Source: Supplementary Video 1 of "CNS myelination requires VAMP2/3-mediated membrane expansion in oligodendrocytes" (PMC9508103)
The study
The authors ask how oligodendrocytes, the myelin-making cells of the central nervous system, add new membrane, and examine the vesicle-fusion proteins VAMP2 and VAMP3 in cultured cells, zebrafish and mice.

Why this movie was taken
It is part of the basic description of VAMP2 exocytosis in culture. Rat oligodendrocyte precursors were transfected with VAMP2-pHluorin and grown without neurons; this cell is 3 days into differentiation and called pre-myelinating by the authors. No inhibitor or toxin is stated. pHluorin is a pH-sensitive GFP, quenched inside acidic vesicles and fluorescent when exposed to the outside at the cell surface; some is already on the surface, so cells were briefly pre-bleached. Single panel, widefield, 63x oil objective. Colour shows intensity only (batlowK map: black lowest, through blue-green and orange, to pale pink highest). The movie was bleach-corrected. Frames are 0.25 s apart; the printed clock runs from 0.00 to 24.75 s. Scale bar 20 µm.

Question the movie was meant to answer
Can VAMP2 exocytosis be detected in a living cultured oligodendrocyte, and if so, where in the cell and with what time course?

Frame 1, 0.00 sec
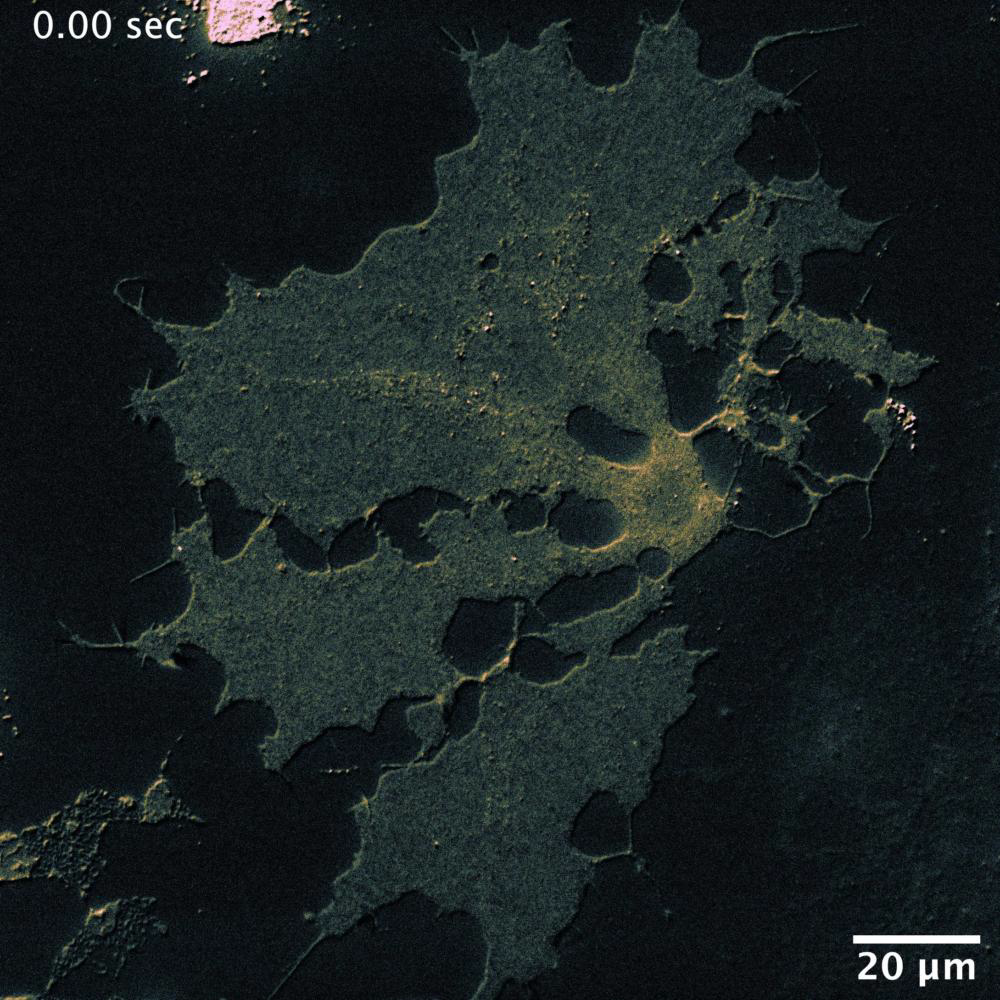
This oligodendrocyte, grown without neurons, is building the flat membrane sheets that would otherwise wrap an axon. Expanding them takes far more lipid and protein than the existing surface can supply, so membrane must arrive in vesicles. VAMP2 is a vesicle SNARE: in other secretory cells it zippers with syntaxin and SNAP partners on the plasma membrane to drive fusion. Its pHluorin tag lies inside the acidic vesicle, quenched, until fusion opens the lumen to the neutral medium. A fusion should therefore appear as a sudden spot that fades as VAMP2 spreads into the surface or is retrieved and reacidified.

The cell has already spread more than 100 µm, with broad sheets, gaps between them and fine filopodia-like or retraction fibres at the margins. An even, dim signal across the sheets fits VAMP2 left on the surface after the pre-bleach. The region where the sheets converge, probably the cell body, is brighter, perhaps because it is thicker or holds reporter in near-neutral biosynthetic compartments. Puncta line up in rows radiating into the sheets, probably along cytoplasm-rich channels or microtubules. One frame cannot tell whether they are fusions, surface clusters or non-acidic endosomes; sudden appearance will be the test.

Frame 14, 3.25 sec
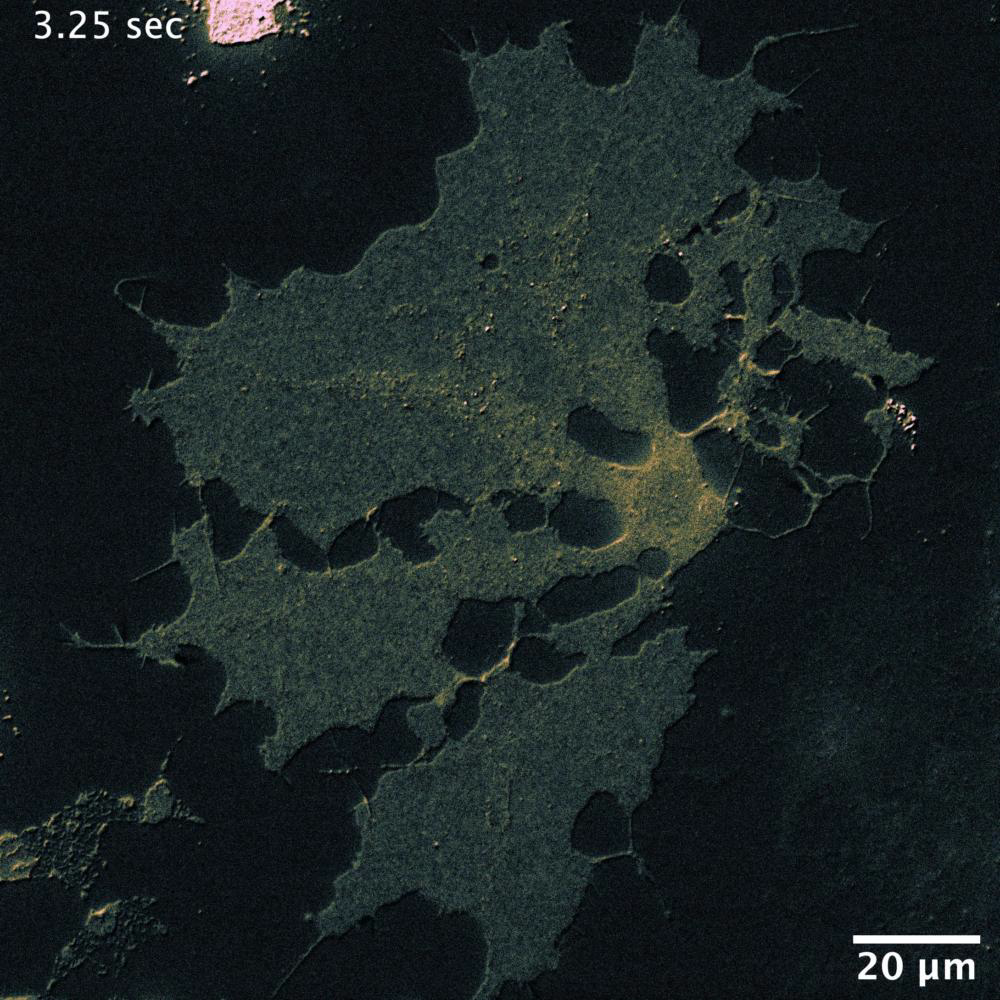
The oligodendrocyte already shows two candidate VAMP2 fusions in these first seconds. At the inner end of the long punctate row running out from the cell body, a compact VAMP2-pHluorin spot appears within one 0.25 s step at 1.25 s, holds until about 2.25 s, and has faded to background by 3.25 s without moving. A second appears just as abruptly at 1.75 s on the sheet margin where it meets the row of gaps; it halves within about a second and is faint by 3.25 s. That order fits a vesicle opening, its lumen neutralising and VAMP2 then dispersing or being retrieved. A carrier drifting into focus should brighten more gradually, though one spot alone cannot exclude it.

Other puncta behave differently. A bright pair in the central sheet persists throughout, so it is probably a stable surface cluster or a non-acidic compartment. Many fainter puncta in the radiating rows rearrange or dim, as they would if carriers were moving along cytoplasmic channels, probably on microtubules. The sheet margins have not visibly advanced, as expected: a single vesicle adds a minute fraction of this cell's surface.

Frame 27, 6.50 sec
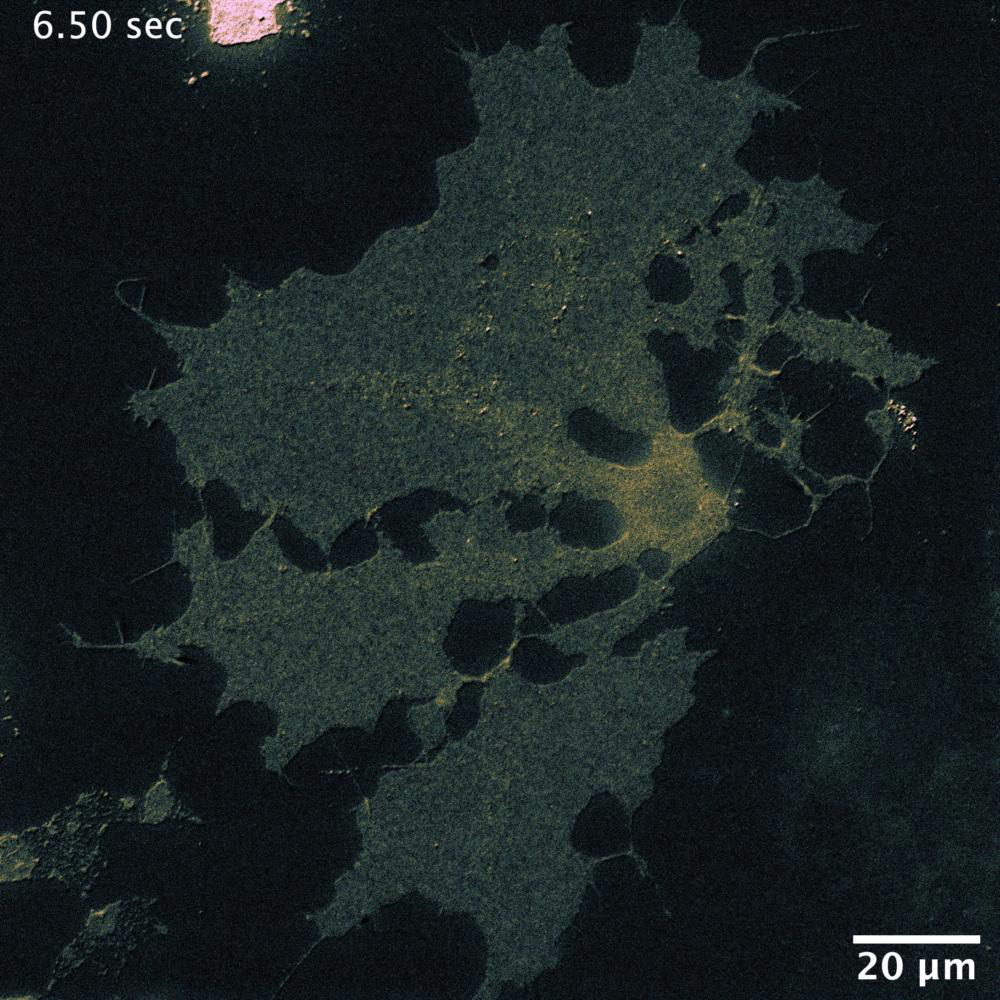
The cell keeps shuffling its labelled carriers while its outline stays fixed, and two candidate fusions appear far from the cell body. A small VAMP2-pHluorin spot lights up near the upper margin of the broad upper sheet at 6.00 s and is already dimmer by 6.50 s. Another appears at 6.25 s a little farther in, on the side of the small gaps, and at 6.50 s is weaker than a moment before. Both arise within one 0.25 s step on sheet that was empty, away from the punctate rows. If they are fusions, VAMP2 vesicles can deliver membrane directly into distal sheet, not only near the cell body. Their very quick dimming would suit VAMP2 escaping rapidly into the surface; an endosome passing through focus remains possible.

Within the rows, puncta change position and brightness from moment to moment without a clear net direction, as expected of a mixed population of moving carriers and recycling endosomes. The central bright pair is still in place, supporting a stable compartment or cluster. Puncta near the small gaps in the upper sheet have weakened, but the whole cell has softened, so focus drift probably explains that dimming.

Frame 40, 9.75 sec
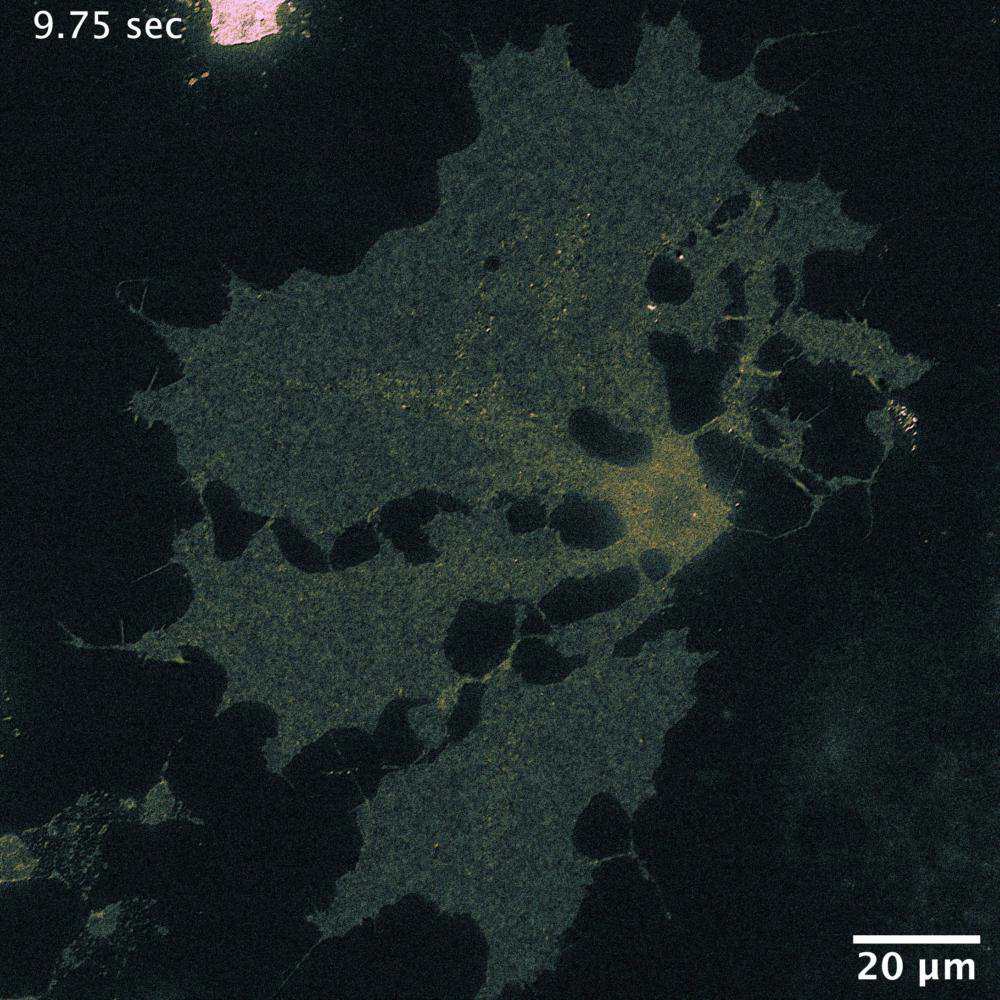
VAMP2 vesicles probably fuse at separate sites in this oligodendrocyte, and one event shows nearly its full course. In the sheet between the cell body and the row of gaps, a VAMP2-pHluorin spot emerges at 7.00 s, peaks at 7.25 s, falls to half by about 8.75 s and is almost lost by 9.75 s, all at the same place. A rise within half a second and a fade over two seconds without travel suits a lumen opening and neutralising, then VAMP2 dispersing into the surface or being reacidified; it fits a passing endosome less well.

At the lower edge of the round gap, a brighter, elongated spot switches on in a single step at 8.25 s and does not fade by 9.75 s. Its two-lobed shape could be two vesicles or a tubule opening together; clustering or a slowly closing pore could explain the persistence. The spot above the same gap is different: it has been there since the first frame and only jitters within about a micrometre, so it is a long-lived cluster or near-neutral compartment. The distal-sheet spots are gone within a second of appearing, which supports their being transient. A small spot over the cell body flashes on at 9.50 s.

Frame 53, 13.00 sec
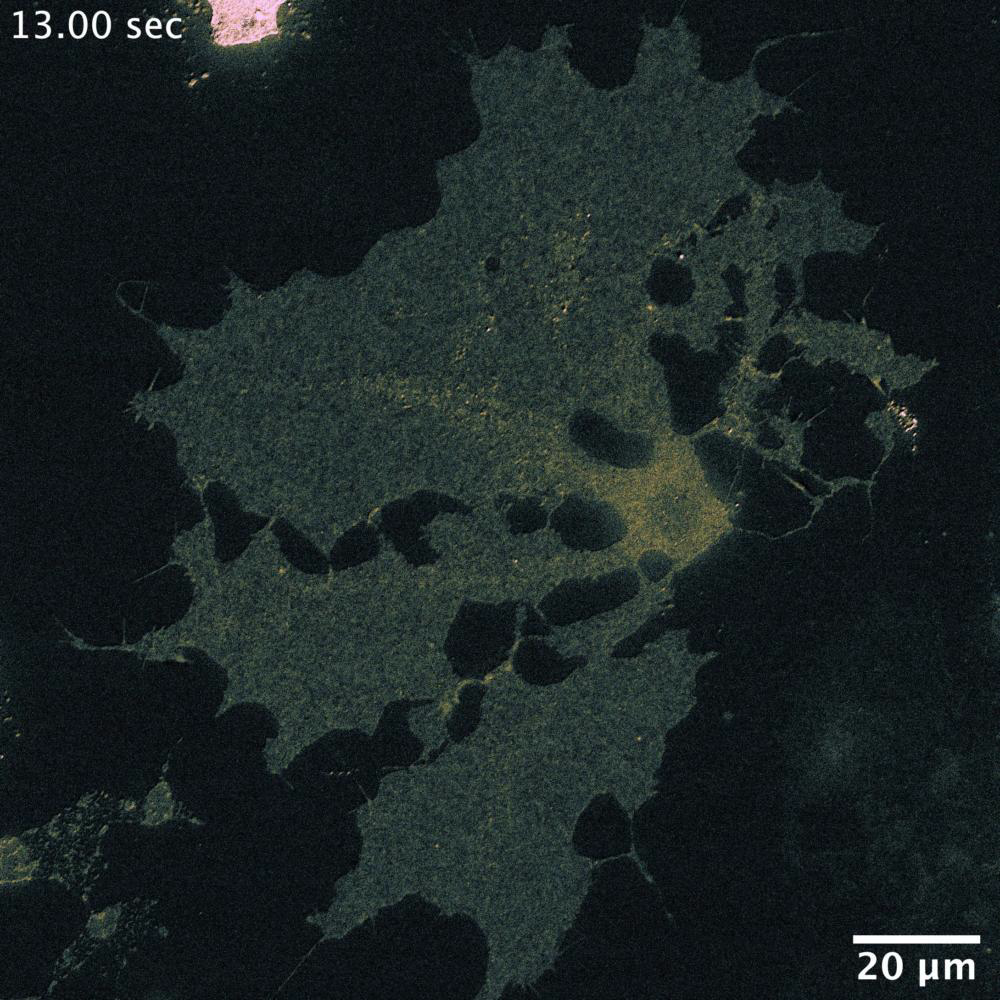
VAMP2 at the lower edge of the round gap now starts to clear after an unusually long stay. The VAMP2-pHluorin spot that switched on at 8.25 s stays bright until about 12.5 s and is clearly weaker at 13.00 s, without leaving its place. If this is a fusion, the site keeps VAMP2 exposed for more than four seconds, compared with about two at the earlier sheet site. In cultured neurons, fused receptors can likewise stay clustered at the insertion site for over four seconds, apparently with the fusion pore closing and reopening (PMC4217495); here that is only a possibility, and a near-neutral endosome held at the edge could fade similarly. Its neighbour above the gap persists.

No other isolated spot makes a convincing new appearance. The spots that stand out in the sheet below the row of gaps and in the lower lobe were visible from the first frames and only dimmed as focus softened, so they are stable clusters or near-neutral compartments. The cell is at its blurriest around 10 to 12 s, so weak fusions could be missed. The flash over the cell body has vanished. A dim, rounded centre in the bright convergence zone is probably the nucleus, supporting its identification as the cell body.

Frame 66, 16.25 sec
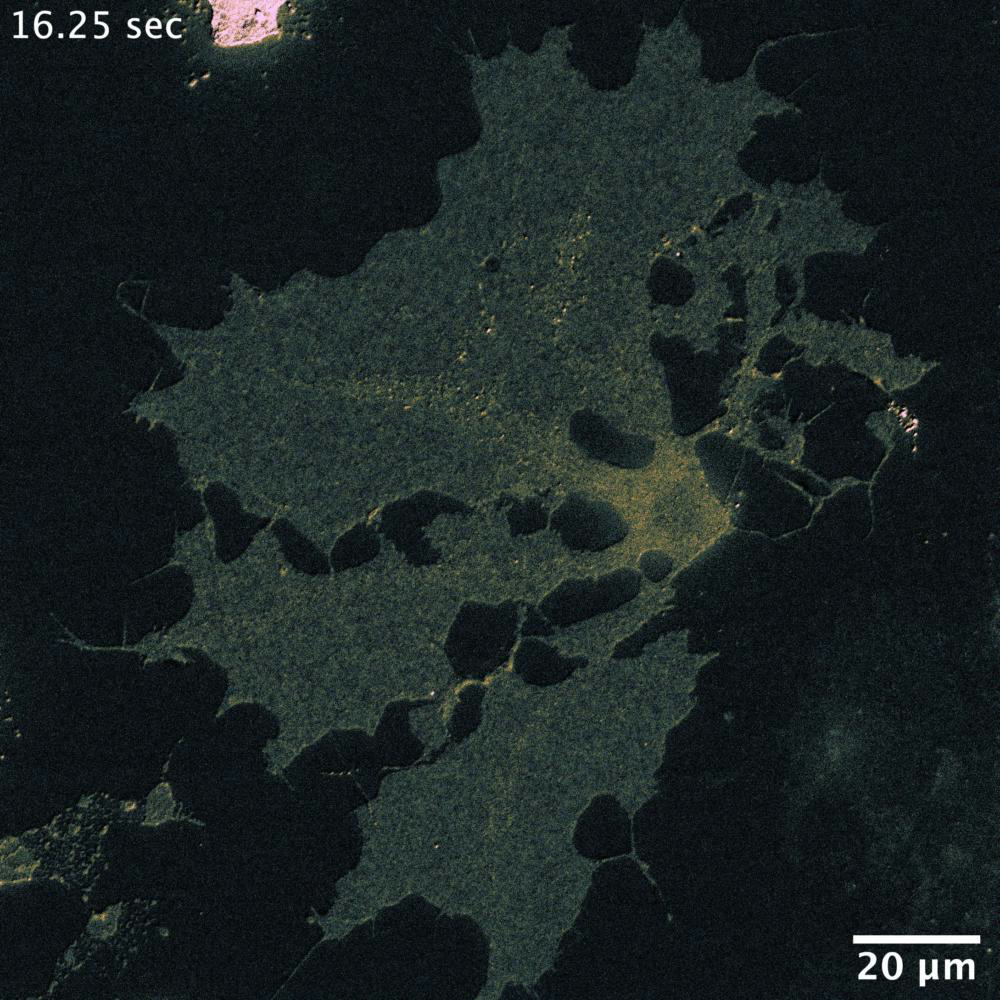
The oligodendrocyte now shows a candidate VAMP2 fusion at its far periphery, at the pointed tip of the broad sheet about 84 µm from the cell body. VAMP2-pHluorin is absent there at 13.25 s, at full brightness by 13.50 s, declines slowly to 15.25 s and then drops out within half a second, being gone by 15.75 s without travel. A faint rim of extra signal, about a micrometre wide, surrounds the spot during its first second, as if some VAMP2 leaks into the surface while the rest stays put. The instant rise suits fusion; the late, abrupt loss could be final collapse and dispersal, or closure and reacidification. It suggests that VAMP2 carriers can reach the very edge, where delivered membrane would be added directly to the margin, though the tip itself does not visibly advance.

The rim spot at the round gap has gone by 14.25 s, completing its six-second course. The spots below the row of gaps, in the lower lobe and on the cell-body margin were labelled earlier and linger, as stable compartments should. At 16.25 s one truly new spot switches on at the sheet edge beside the narrow strand at the lower gaps. Puncta in the radiating rows look crisper, but so do the gap edges, so refocusing probably explains much of that.

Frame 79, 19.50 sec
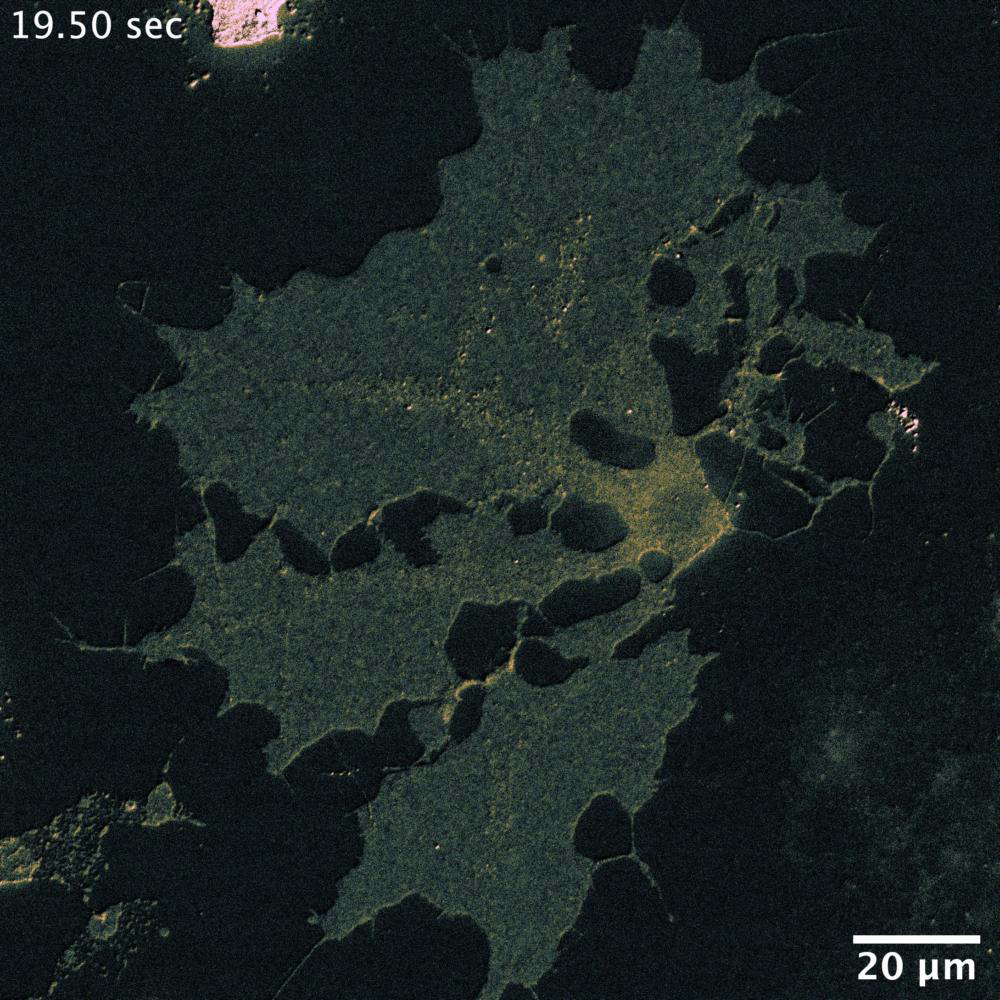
The oligodendrocyte produces a candidate VAMP2 fusion close to the cell body, in the sheet beside the elongated gap that borders it. No VAMP2-pHluorin spot is there at 17.75 s; one is fully bright at 18.00 s and still holds about two thirds of its brightness at 19.50 s, without travelling. A rise within a quarter second suits a vesicle lumen neutralising on fusion, and the slow decline suits VAMP2 retained before it disperses or is recaptured.

A second event behaves differently. At the edge of a radiating row in the upper sheet, a compact spot appears at 19.25 s; by 19.50 s its centre has dimmed while the signal around it has widened by roughly half a micrometre to a micrometre. That outward spread is what VAMP2 diffusing into the plasma membrane should look like. A brief spot on the lower lobe's margin from 16.75 s lasts about a second. The spot beside the narrow strand that appeared at 16.25 s fades only gradually and is still faintly visible, a slower course. With the earlier tip candidate, delivery looks scattered from the proximal sheet to the margin. Spots on the cell-body margin, in the lower lobe and below the row of gaps persist as stable compartments. Gap rims and the probable nucleus look sharper, probably from refocusing.

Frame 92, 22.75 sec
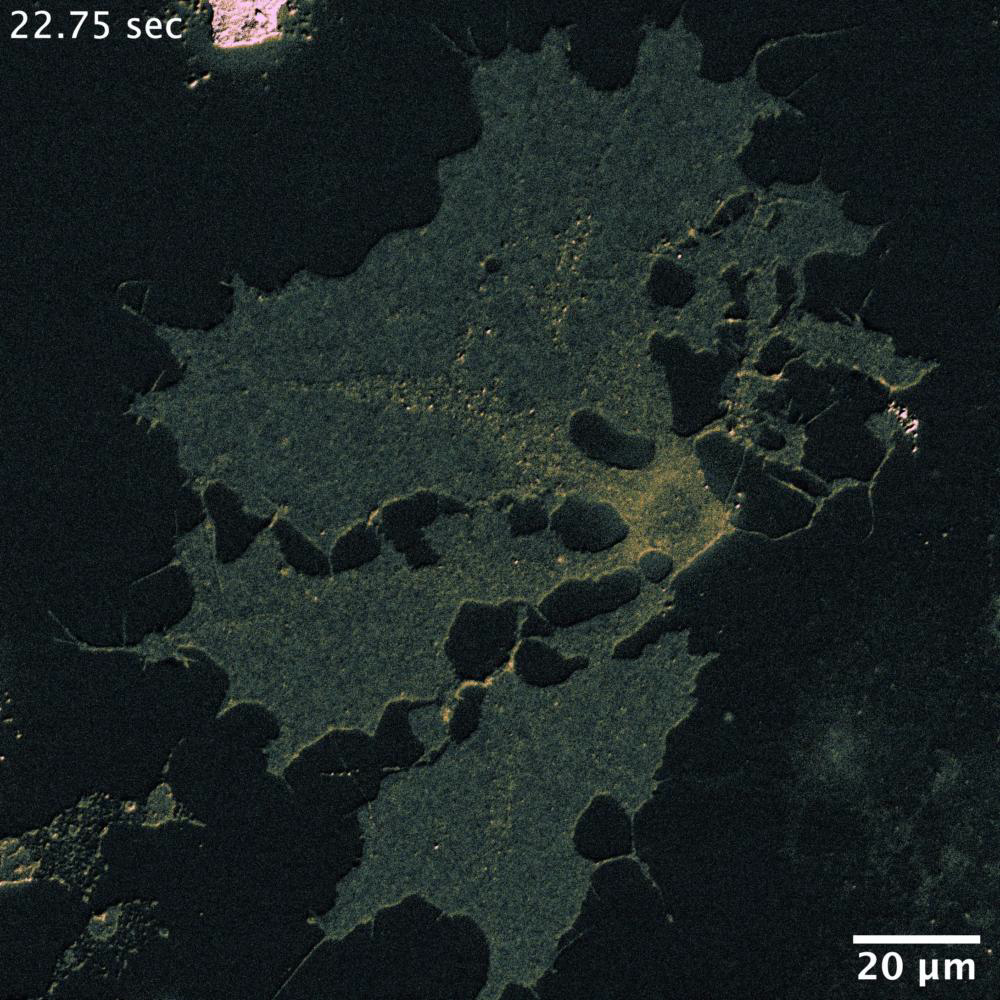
The oligodendrocyte now shows what looks like VAMP2 spreading into its surface. In the proximal sheet between the elongated gap and the row of gaps, VAMP2-pHluorin flashes on at 21.50 s. A quarter second later the centre has collapsed and a diffuse patch reaches almost 2 µm outward, thinning over the next second. Full fusion followed by lateral diffusion explains this well: a moving endosome would shift as a spot, and reacidification would dim it without widening. A second brief spot, in the sheet just beyond the elongated gap, appears at 22.00 s, halves within a quarter second and is gone by 22.75 s.

The slower event beside the elongated gap ends differently. It is still clear at 20.00 s, drops sharply at 20.25 s and is indistinguishable by 20.50 s, about two and a half seconds after it began. So VAMP2 may leave fusion sites either at once or after a hold, although dispersal and reacidification cannot be told apart for the slow one. The earlier row-edge spot has dissolved into a faint patch and faded. Spots below the row of gaps, in the lower lobe, on the cell-body margin and on the strip below the cell body persist and have sharpened with the puncta in the rows, so refocusing is likelier than a burst of exocytosis there. The outline remains unchanged.

